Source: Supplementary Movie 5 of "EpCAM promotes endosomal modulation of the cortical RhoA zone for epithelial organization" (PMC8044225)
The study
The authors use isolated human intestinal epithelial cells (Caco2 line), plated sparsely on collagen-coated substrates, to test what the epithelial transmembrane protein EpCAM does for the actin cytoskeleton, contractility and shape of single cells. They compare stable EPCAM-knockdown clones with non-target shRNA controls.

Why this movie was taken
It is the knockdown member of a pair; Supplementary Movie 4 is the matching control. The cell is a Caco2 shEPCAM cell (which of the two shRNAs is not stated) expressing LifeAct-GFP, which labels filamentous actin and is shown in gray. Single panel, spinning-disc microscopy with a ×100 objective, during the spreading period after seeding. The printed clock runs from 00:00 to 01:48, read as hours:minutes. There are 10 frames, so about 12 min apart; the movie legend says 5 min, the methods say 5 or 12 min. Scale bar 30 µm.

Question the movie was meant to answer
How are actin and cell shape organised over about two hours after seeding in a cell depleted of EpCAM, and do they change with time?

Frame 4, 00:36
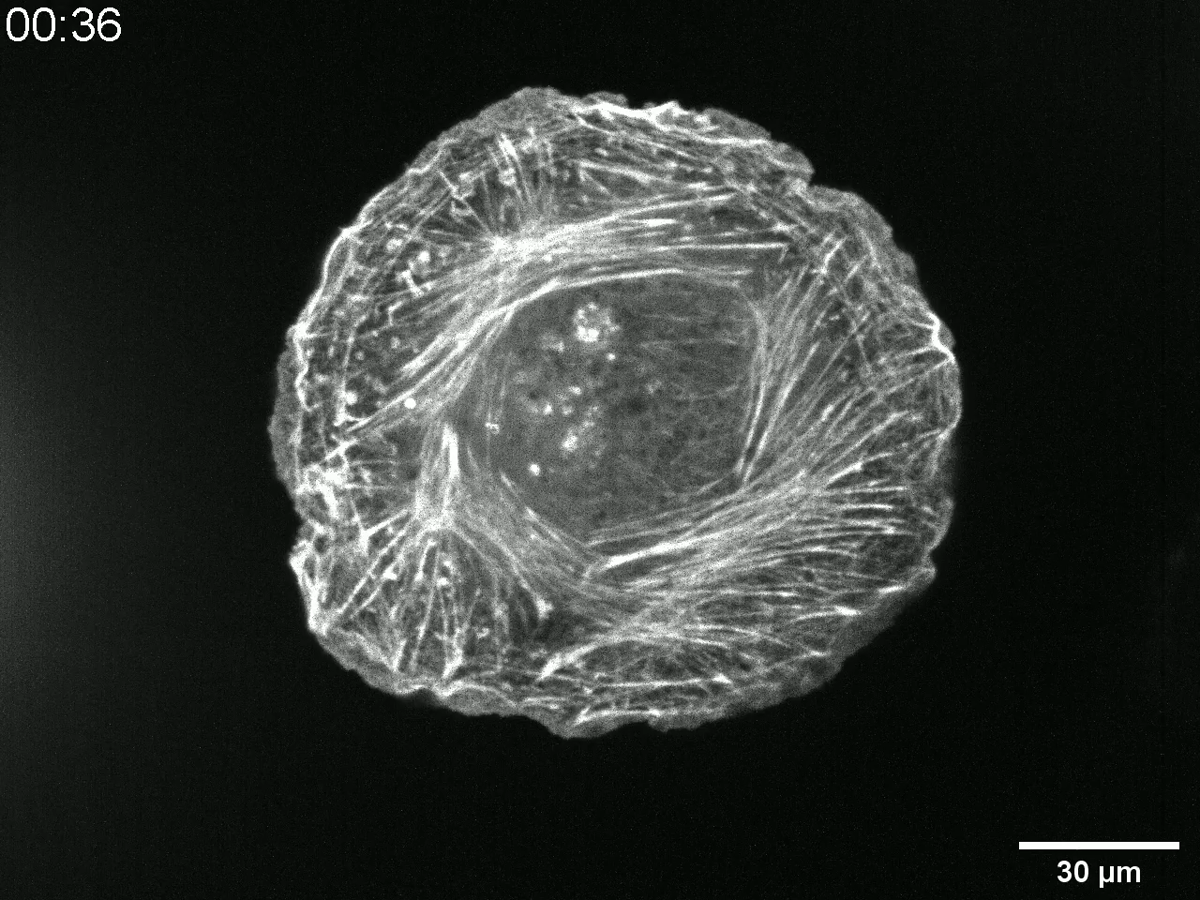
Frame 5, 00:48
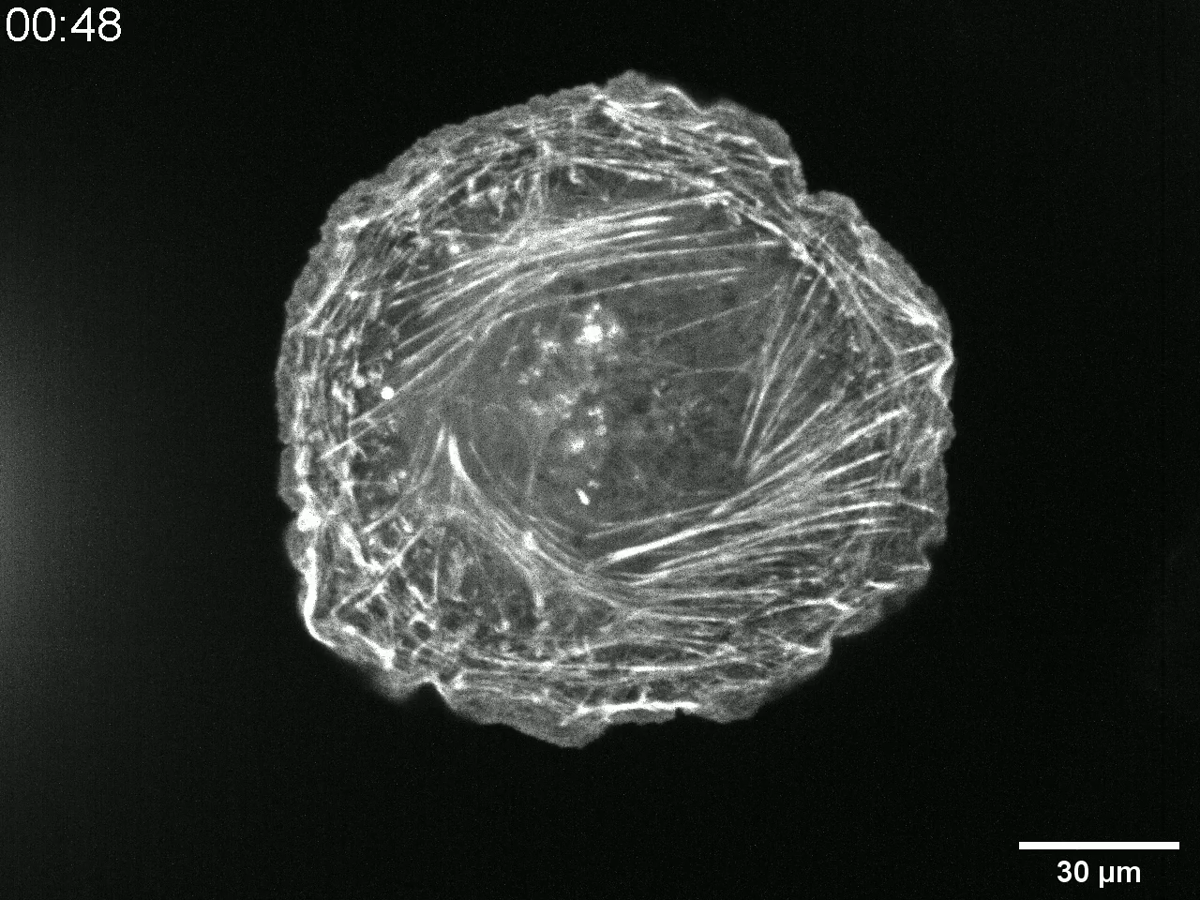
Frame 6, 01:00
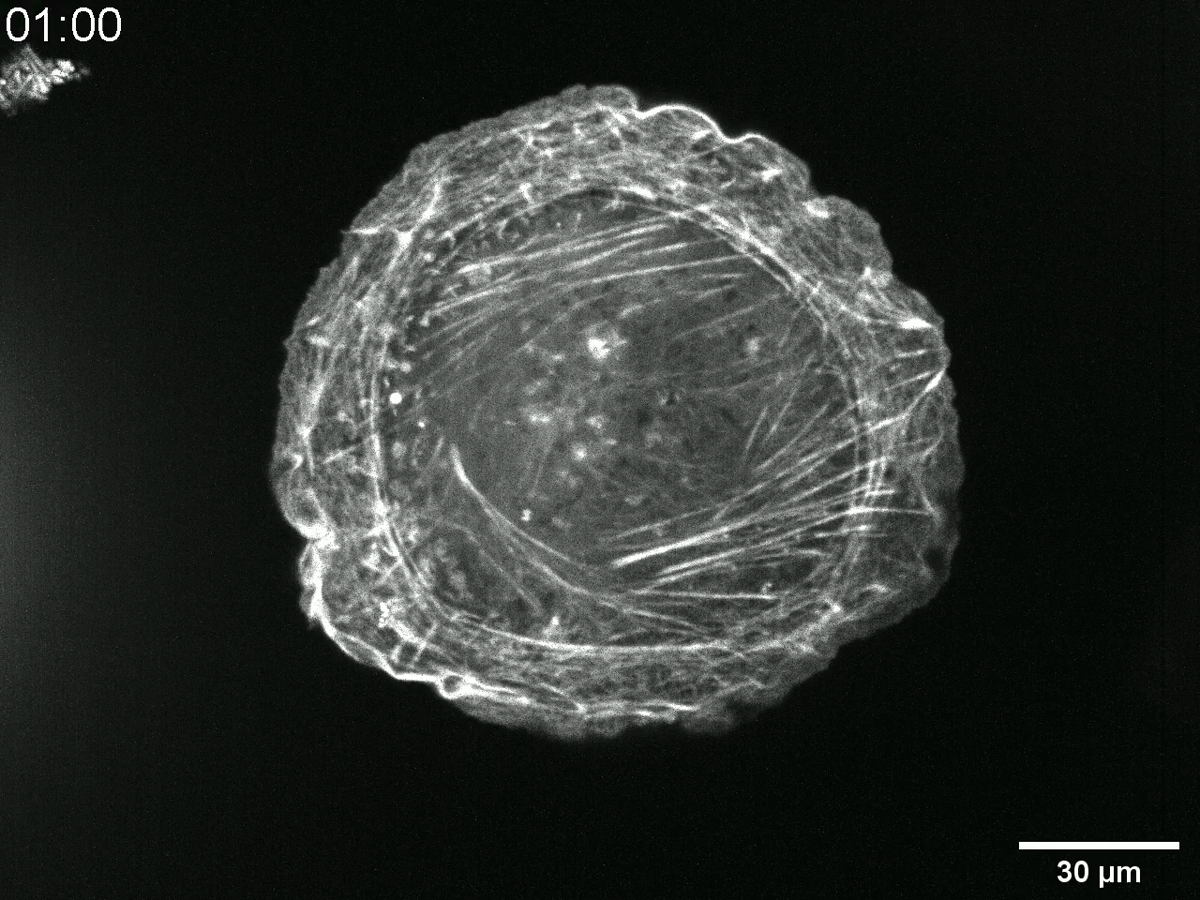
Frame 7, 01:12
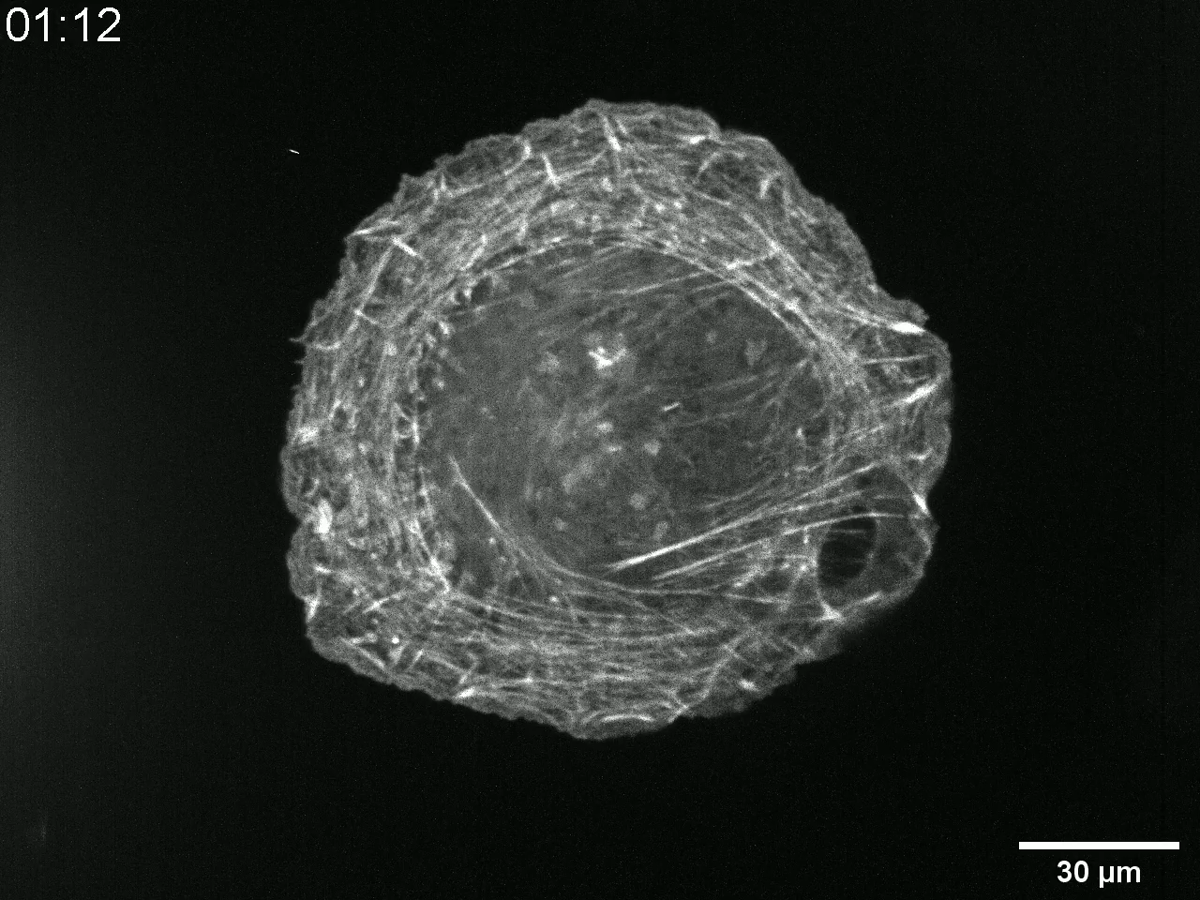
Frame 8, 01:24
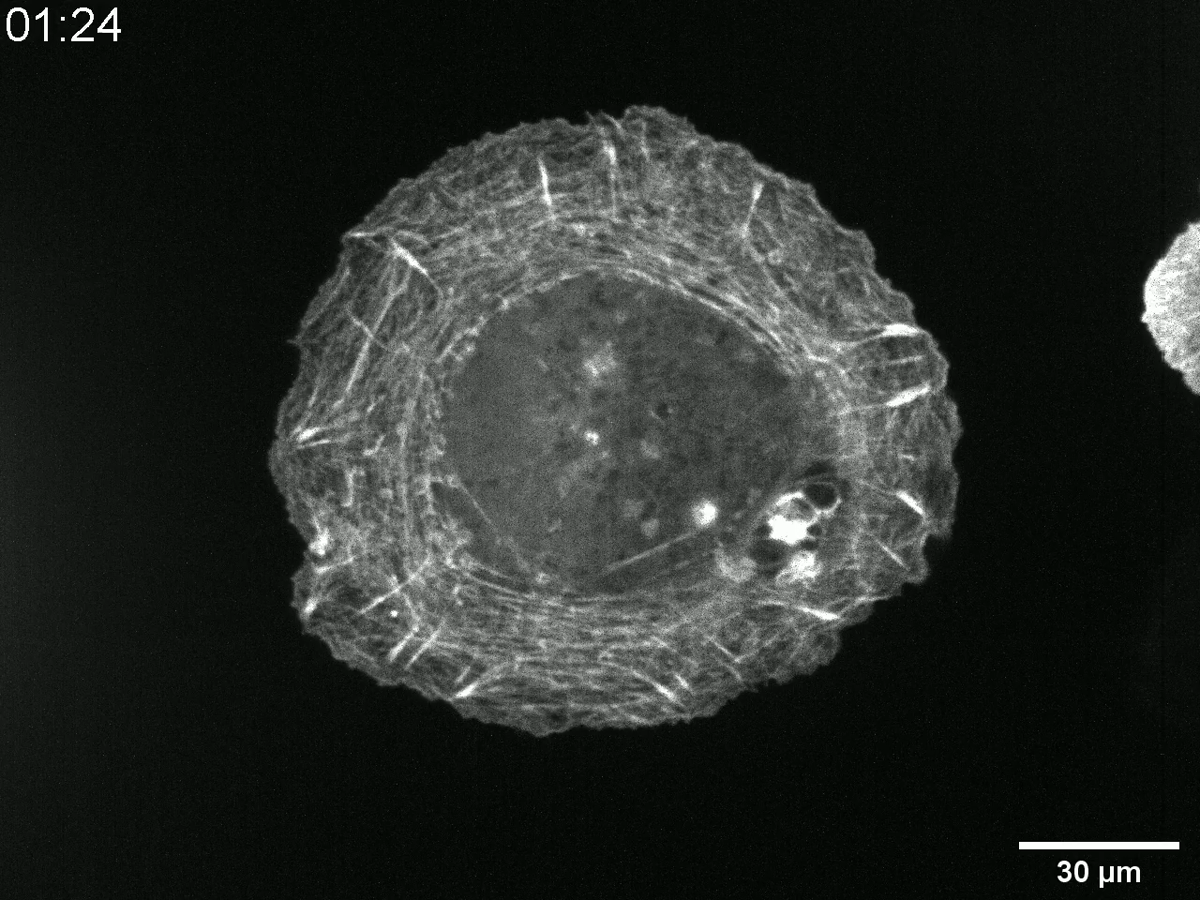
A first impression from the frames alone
Transient tilted or aligned bundle order that reverts to radial order. Seen: radial fibres become long oblique bundles at 00:36-00:48. These thin from 01:00 and are nearly gone by 01:24, when radial bundles and arcs dominate. The upper and lower-right sets are roughly parallel to each other, so the pattern could be a one-handed pinwheel or simple alignment along one axis; the steeper right-hand set fits the pinwheel better. Known: in isolated adherent cells, radial fibres can tilt chirally and then develop into parallel stress fibres. Inference: this cell seems to enter that route and then leave it, as if symmetry breaking was started and aborted. The notes stress handedness, but two-fold alignment has not been excluded.

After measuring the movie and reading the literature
Aligned actin cables appear, then fade
In the one filmed EpCAM-depleted intestinal cell, long aligned actin cables built up over about 48 minutes and had largely gone by 84 minutes, while a ring-shaped actin belt took over.

What is missing comes first. This is one cell in the only knockdown actin movie, one plane every 12 min, without adhesion or myosin label. Repetition, mechanism and any role of EpCAM are untested, and a small focus shift is not excluded.

What is seen is still clear. At 00:24 a polygonal actin ring surrounds the nucleus and receives radial fibres; by 00:36-00:48 straight, roughly parallel bundles lie in its place. Oblique segments rise from 0 to 3.62 cell radii at 00:48 and are 0 at 01:24. Nematic order doubles from 0.30 to 0.60 and returns to 0.29. Loss is staggered: the right set declines from 00:48, the upper set halves by 01:12, the lower-right set goes last. A second ring moves inward meanwhile. In the single control cell alignment rises to 0.53 and stays.

Two parts of the first reading fail. The cell does not return to radial order; its intermediate zone becomes more circumferential. And neither a pinwheel nor simple alignment fits alone: alignment plus an achiral ring explains 63%, adding one-handed tilt 75%.

Some results speak against me. The tracked bundle strengthens until 01:12 and fades only then, beside a local hole and debris. Band signal rebounds slightly after 01:24, long-segment order recovers through the belt, and fine contrast in the centre dips at 01:24. I therefore put fusion of arcs and radial fibres into bundles that are not kept at 55%.

The source paper narrows the novelty. It cites this movie for an 'apparent frozen state', which the movie does not show. But it also reports that low-dose ROCK inhibition gives knockdown cells linear fibres and that mild blebbistatin gives 'swirling of actin cables' with a few stress fibres, and concludes that arc contractility controls maturation. A vehicle-treated knockdown cell in Fig. 5f even keeps a few thick central bundles. That such cells can build these bundles is thus already implied. Tilted ventral fibres are normal in Caco-2, and epithelial ventral fibres are known to be dynamic.

What remains is small: in one untreated knockdown cell the bundles appear and disappear spontaneously within two hours. This is a new case of a known kind. It raises, without testing, the idea that the defect lies in keeping stress fibres rather than making them.

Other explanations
1. Aborted chiral-to-linear symmetry breaking (about 17% as main driver). For: one-sense tilt excludes zero in frames 3-6; Caco-2 cells normally have tilted ventral fibres; the source paper reports swirling under mild myosin inhibition. Against: 3 of 12 sectors do not fit, R2 gains only 0.63 to 0.75, and the perinuclear ring seems to be the source. Handedness unknown.
2. Focus shift (about 13%). For: single plane; centre fine contrast falls by a third at 01:24 and partly recovers. Against: loss is staggered by region, all-round lamellar contrast is flat from frame 6, and a remnant is visible at 01:24. Not excluded.
3. Local detachment or injury at the lower right (about 10% as sole cause). For: hole at 01:12, debris at 01:24, and the tracked bundle fades just then. Against: the right set declines from 00:48, and the upper set, away from the hole, has halved by 01:12.
4. Idiosyncratic or stressed cell (about 5% as sole cause). For: n = 1; about 12,900 µm² against 1,450 µm² for the control by printed bars, which look inconsistent across the paper. Against: the end form matches Figs 1d-f and 2a,b.

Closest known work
NEAREST: the source paper PMC8044225 itself (opened): mild ROCK or myosin inhibition lets knockdown cells form linear or swirling fibres. Left as new: in one untreated knockdown cell such bundles arise and are lost within 2 h.
PMC6432717 (opened): fibroblasts go circular, radial, chiral, linear; non-skin epithelial cells stay circular, with sparse ventral fibres more dynamic than in fibroblasts. Same: short-lived ventral fibres in a circular epithelial cell. Different: micropatterns, hours, sparse unorganised fibres, no EpCAM loss.
PMC12387757 (opened): isolated Caco-2 cells on collagen have tilted ventral fibres and a dorsal concentric ring. Same: cell line and both structures. Different: imaging starts 2-3 h after seeding, EpCAM normal; no such loss in the passages read.
PMC4714978 (opened): arcs fuse into ventral fibres; untensed fibres are disassembled. A possible mechanism; U2OS cells.
PMC9922260 (opened): radial, chiral, linear sequence; 'reversal' means handedness.

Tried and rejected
- 'Returns to radial order': rejected; intermediate zone becomes circumferential.
- Pure pinwheel and pure alignment: each rejected as sole description.
- Rigid rotation: global axis drifts 21° to 7° (frames 4-7), but the tracked bundle keeps its angle.
- My earlier statement that the lamella simply stays sharp: withdrawn; contrast drops about 10% by frame 6, then is flat, and the centre drops at frame 8.
- My earlier claim that loss is gradual in the tracked bundle: withdrawn.
- Long-segment nematic order as sole proof of reversal: rejected, as it rebounds through circumferential segments.
- Tracked-bundle contrast at frames 9-10: discarded, arcs and debris entered.
- First synthetic test gave NaN; repeated successfully.

